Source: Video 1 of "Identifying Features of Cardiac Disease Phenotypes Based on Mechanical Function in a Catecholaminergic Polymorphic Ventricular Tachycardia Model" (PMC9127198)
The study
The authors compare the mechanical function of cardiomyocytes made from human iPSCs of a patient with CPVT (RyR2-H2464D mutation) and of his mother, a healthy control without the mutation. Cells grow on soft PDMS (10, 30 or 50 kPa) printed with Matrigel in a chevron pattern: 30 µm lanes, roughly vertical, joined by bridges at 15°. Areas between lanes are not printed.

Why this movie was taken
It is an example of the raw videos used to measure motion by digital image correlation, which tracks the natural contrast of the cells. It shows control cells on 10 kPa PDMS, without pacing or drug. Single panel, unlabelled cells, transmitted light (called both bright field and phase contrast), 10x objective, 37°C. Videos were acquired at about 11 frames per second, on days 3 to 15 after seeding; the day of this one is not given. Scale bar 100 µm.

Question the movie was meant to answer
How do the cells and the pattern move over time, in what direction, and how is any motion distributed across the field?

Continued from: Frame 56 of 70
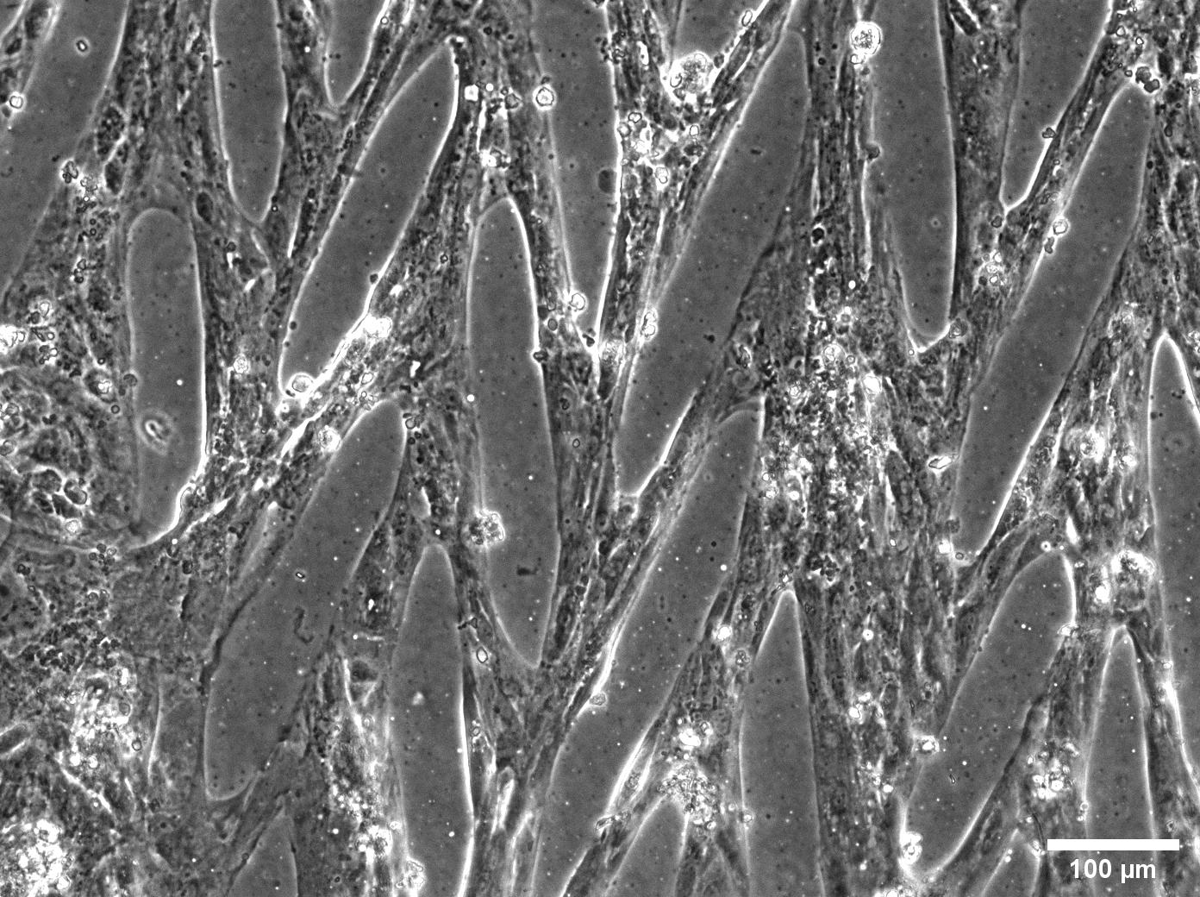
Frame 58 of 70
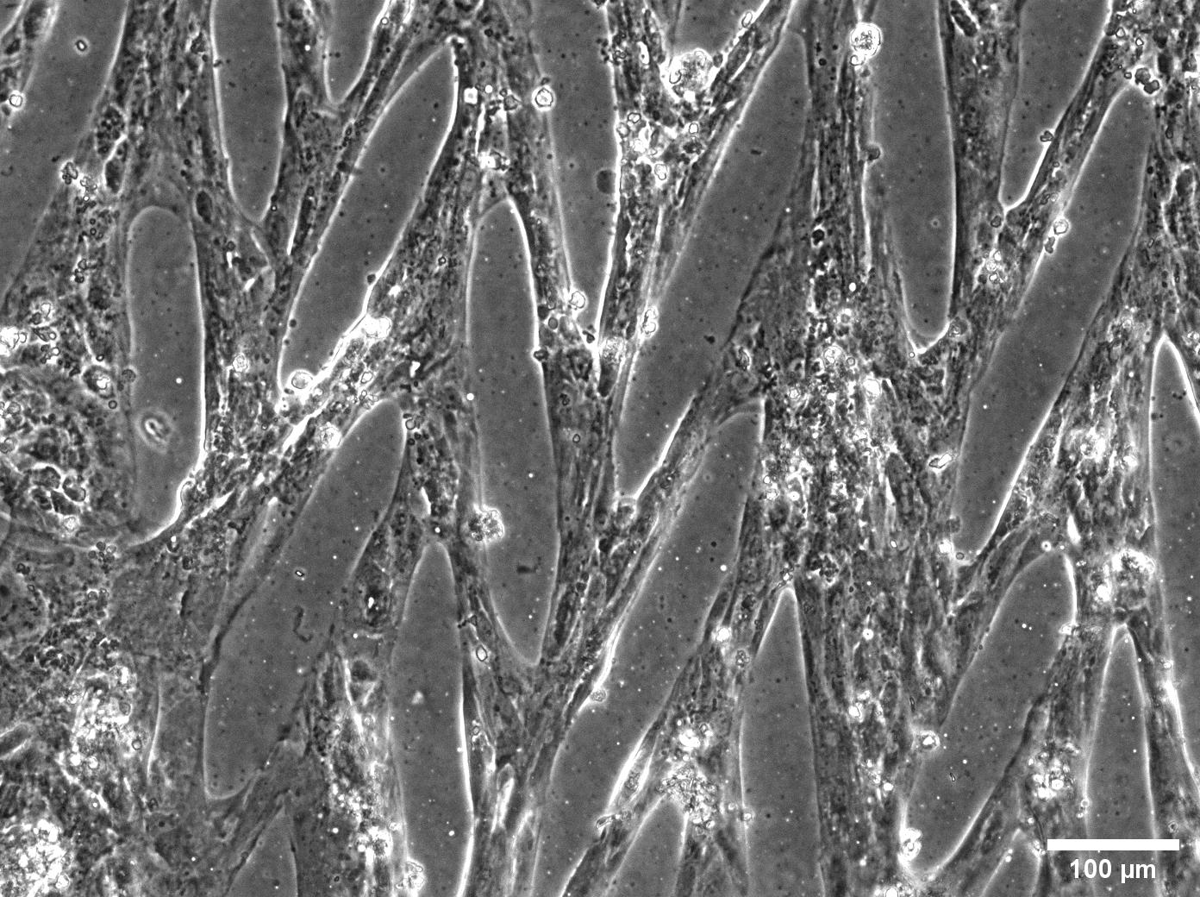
The cells complete most of their third shortening, so frame 56 was the early rise of a true beat. Over about 0.2 seconds the tissue below the left-hand island moves roughly another 3 µm toward the top, and the lower disordered patch a little over 2 µm. The round cell at the neighbouring island's tip follows by about 2 µm and has reached about the same fraction of its earlier peak as the corner. The lane higher up moves about 3 µm the opposite way, so tissue again converges from both ends.

The right-hand lanes slide about 3 µm farther in their own opposed directions, and the average displacement is much the same on the left, in the middle and on the right. Bare PDMS moves less than the tissue, again favouring local pulling over stage drift. RyR2-released calcium has presumably recruited most of the crossbridges this beat will use, with the stretched gel now resisting them. The alternating, lane-by-lane pattern persists into a third beat, so it is set by the network's structure rather than by chance.

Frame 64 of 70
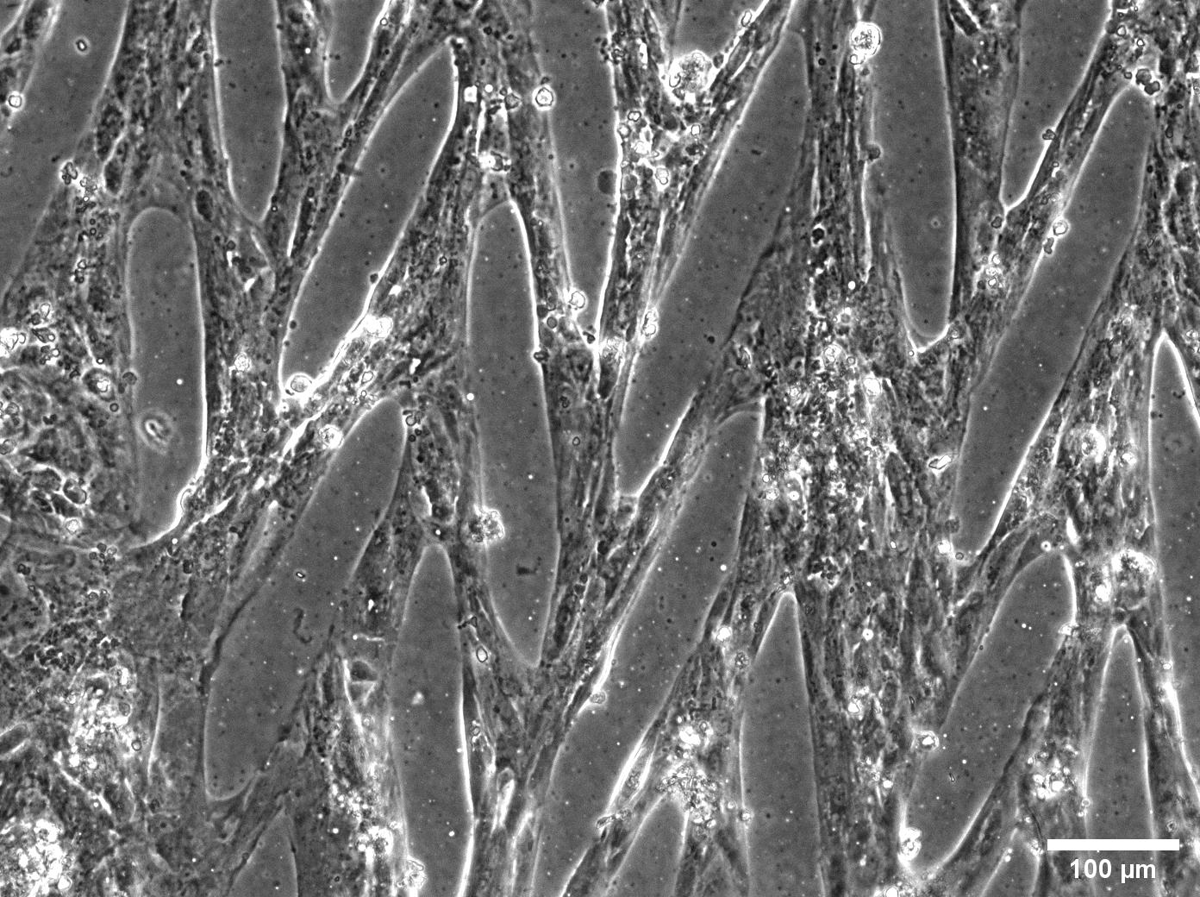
The network is relaxing from its third twitch, which confirms it as a full beat like the two before. It peaks near frames 60 to 61, then recoils. By frame 64 the corner below the left-hand island has come back about 3 µm from its peak, and the lower disordered patch and the neighbouring island-tip cell about 2 µm each. Tissue just below that tip has returned only about 1 µm, lagging as before. Bare PDMS returns by smaller amounts in step with the cells beside it, so the gel is being unloaded.

About half of the average displacement is gone eight frames after onset, as in the second beat. Such repeatability suggests that calcium removal and crossbridge detachment keep a stable pace, with the stretched gel, adhesions and neighbours pulling tissue back along the same path.

The right-hand lanes recoil about 3 µm, again in opposite directions on the two sides of one island. Three matching beats there leave little doubt that this tissue is mechanically active or pulled by active neighbours, although motion alone cannot prove excitation.

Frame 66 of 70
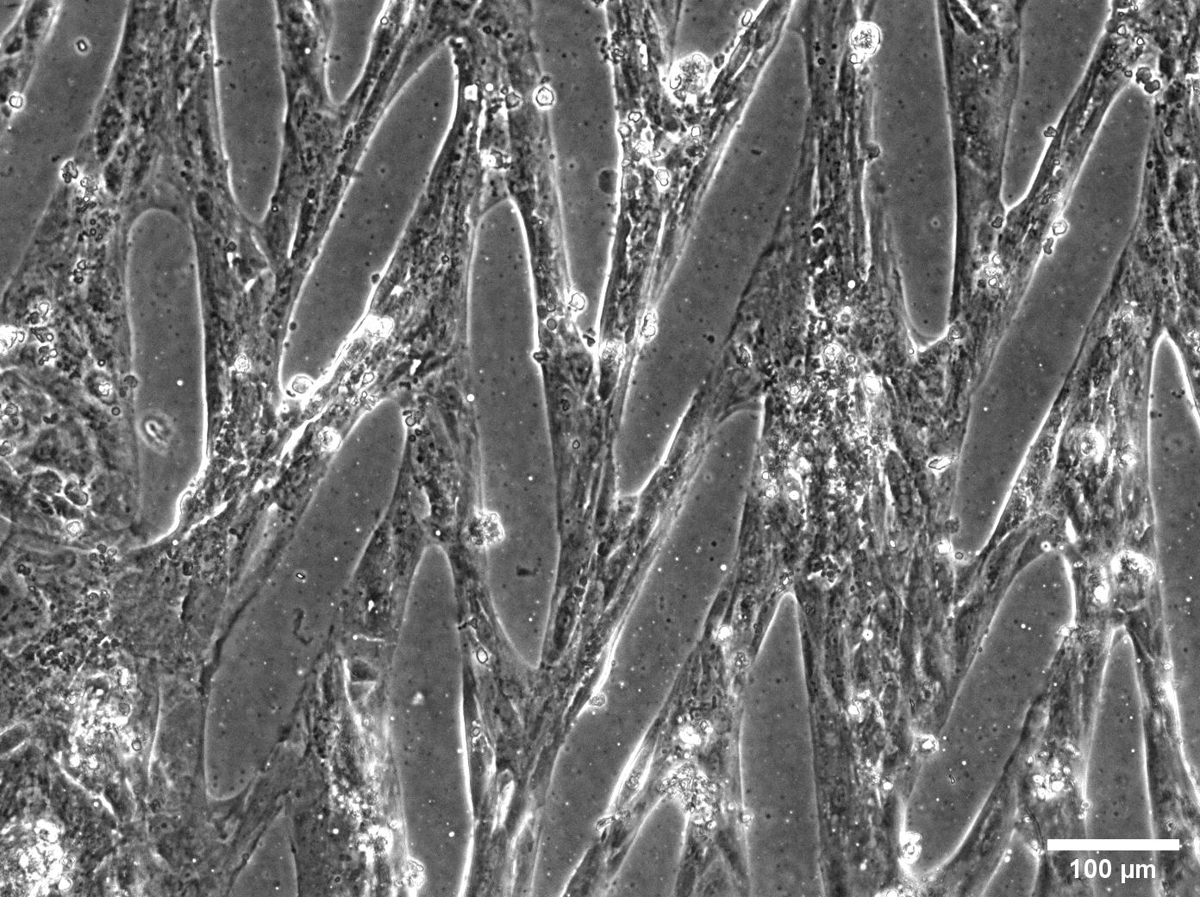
The network is in the late phase of its third relaxation. Over about 0.2 seconds the corner below the left-hand island moves about 1.5 µm farther from the top and the round cell at the neighbouring island's tip about 1 µm. The attached cell just below the tip moves about 2 µm, because it had more left to return. The right-hand lanes recoil by another 1.5–2.5 µm. About a fifth of the average peak displacement remains.

This tail again falls about ten frames after onset, with the tissue below the island tip settling after the corner. A lag repeated over three beats, at about 0.13 seconds, points to stable differences in load or calcium removal between neighbouring cells. Few crossbridges probably remain attached, and the gel has little stored strain left to return.

At the 21-frame interval, the next beat would start near frame 77, after the movie ends.

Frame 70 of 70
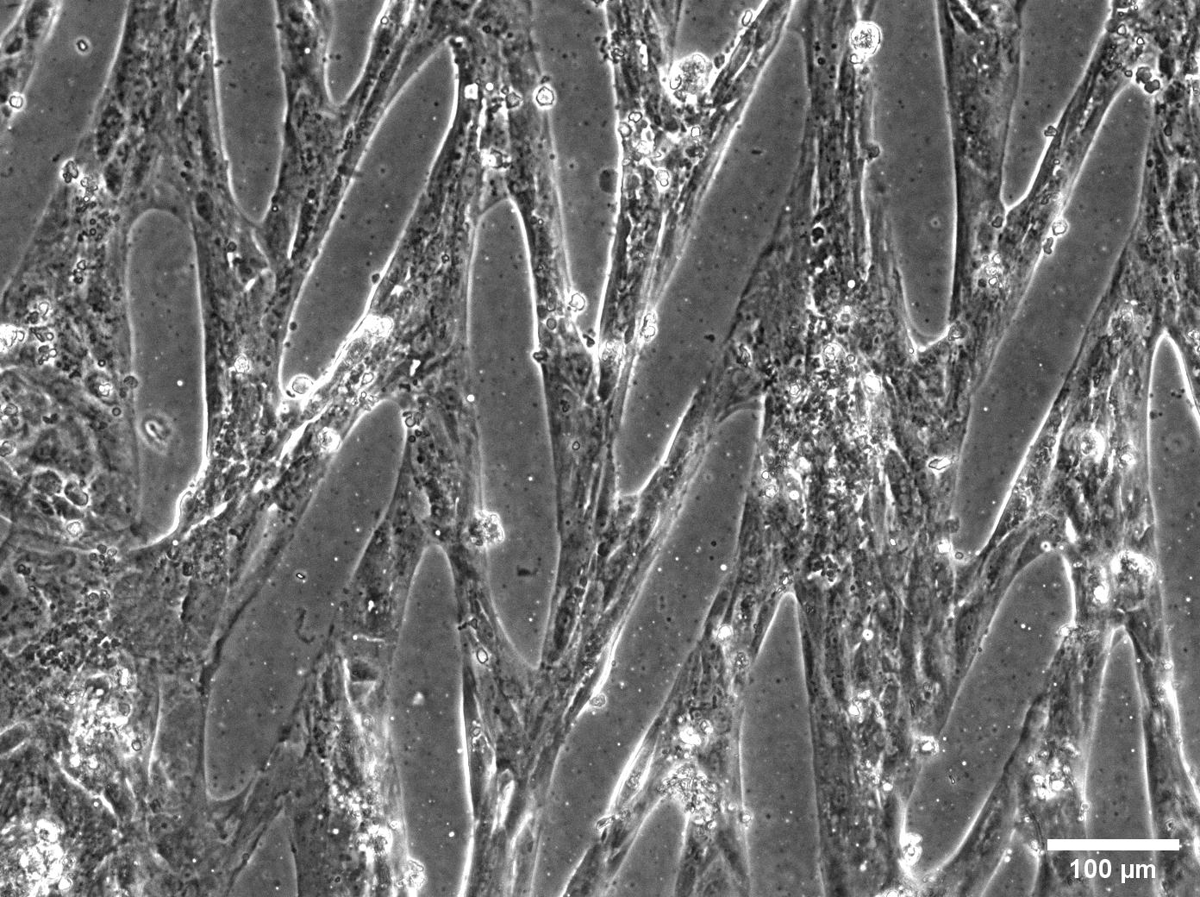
The network settles almost to mechanical rest, probably its fourth diastole in view, and the movie ends there. Over about 0.35 seconds the last recoil, under 1 µm in most lanes, fades. The corner below the left-hand island, the disordered patch and the right-hand lanes end within about 0.3 µm of their resting positions, and only the slowest tissue stays up to 1 µm away. Cytosolic calcium is presumably low again, with resting tension balanced by the gel and adhesions, and no extra contraction follows the beat.

The rhythm also explains the opening frames: frame 1 shows the same degree of contraction as the frames one, two and three periods later, each in mid-relaxation. The movie therefore begins during the recoil of a fourth beat.

Across the beats, tissue all over the field slides several micrometres along the lanes and back, with neighbouring lanes, or two ends of one lane, often moving in opposite directions. Fixed alignment, adhesions and local pulling probably set this pattern; without a calcium or voltage signal, how excitation spreads remains unproven.

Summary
The healthy mother's cardiomyocytes form a continuous, branching sheet on 10 kPa PDMS and beat spontaneously. Probably, pacemaker-like cells here or outside the view trigger action potentials, RyR2 releases calcium, and crossbridges shorten cells against the gel, their adhesions and their neighbours. Calcium removal then lets this stretched load recoil. None of these molecular steps is visible; the movie shows only motion.

At about 11 frames per second, the roughly 6.3 s movie opens during the relaxation of one beat, over by about frame 6, and then shows three full twitches, starting near 1.2, 3.1 and 5.0 s (frames 14, 35 and 56). The interval of about 1.9 s gives roughly 30 beats per minute. The whole field starts within about a frame, reaches half of its displacement in about 0.1 s and peaks 0.4–0.5 s after onset. It loses about nine tenths of that displacement by about 1 s after onset. Between beats the network stays still, with no extra contractions seen, and returns to its starting positions.

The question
The movie answers this well for displacement. The cells move in repeated, almost identical twitches, mainly along the lanes: vertical displacement is about two to three times the horizontal. Frames 14–19, 35–40 and 56–61 show shortening; 20–26, 41–47 and 62–68, like frames 1–6, show relaxation. At the peak the tissue is displaced by about 2 µm on average and by 4–7 µm in the strongest stretches.

Direction differs between places. The corner below the left-hand island, the lower disordered patch and the neighbouring island's tip move about 3–5 µm toward the top, while the lane beside the diagonal island's upper half moves about 6 µm toward the bottom. On the right, tissue on one side of an island slides about 6.5 µm toward the bottom and on the other about 5 µm toward the top. The left, middle and right thirds move by nearly equal amounts on average, so motion is patchy but distributed over the field. Bare PDMS moves less, from under 1 to about 2 µm, as if dragged by its neighbours. The authors' strain map of this same field agrees: compressive strain appears throughout the network, mostly a few percent with hot spots of 10–15%. Low displacement at a point does not prove inactivity.

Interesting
Displacement and shortening need not coincide. In the authors' map one of the strongest compressions lies in the disordered patch beside the left-hand island, parts of which travel under 2 µm while tissue around them moves farther. Pulls probably converge there and partly cancel. I am fairly sure of the pattern, less of the cause; sarcomere staining and traction force measurements on the same cells would separate active shortening from passive compression.

Relaxation is staggered in a fixed way. Tissue just below the island tip reaches half-relaxation about 0.13 s after the nearby corner in all three beats, although the round cell on the tip itself does not lag, and the timing map repeats almost exactly from beat to beat. Uneven load or calcium removal could explain this. I am confident of the lag, not of its cause; faster imaging with a calcium dye would help.

Onsets spread by only about 0.13 s, without a clear gradient across the field, so no travelling wave is resolved. In control iPSC monolayers, conduction at about 9–11 cm/s [PMC7844414] would cross this view in roughly 10 ms. The small onset differences are therefore more likely mechanical, and in other spontaneously beating iPSC sheets contraction also starts from several sites although excitation travels one way [PMC7511828]. This remains a moderately confident guess; voltage imaging at hundreds of frames per second would test it.

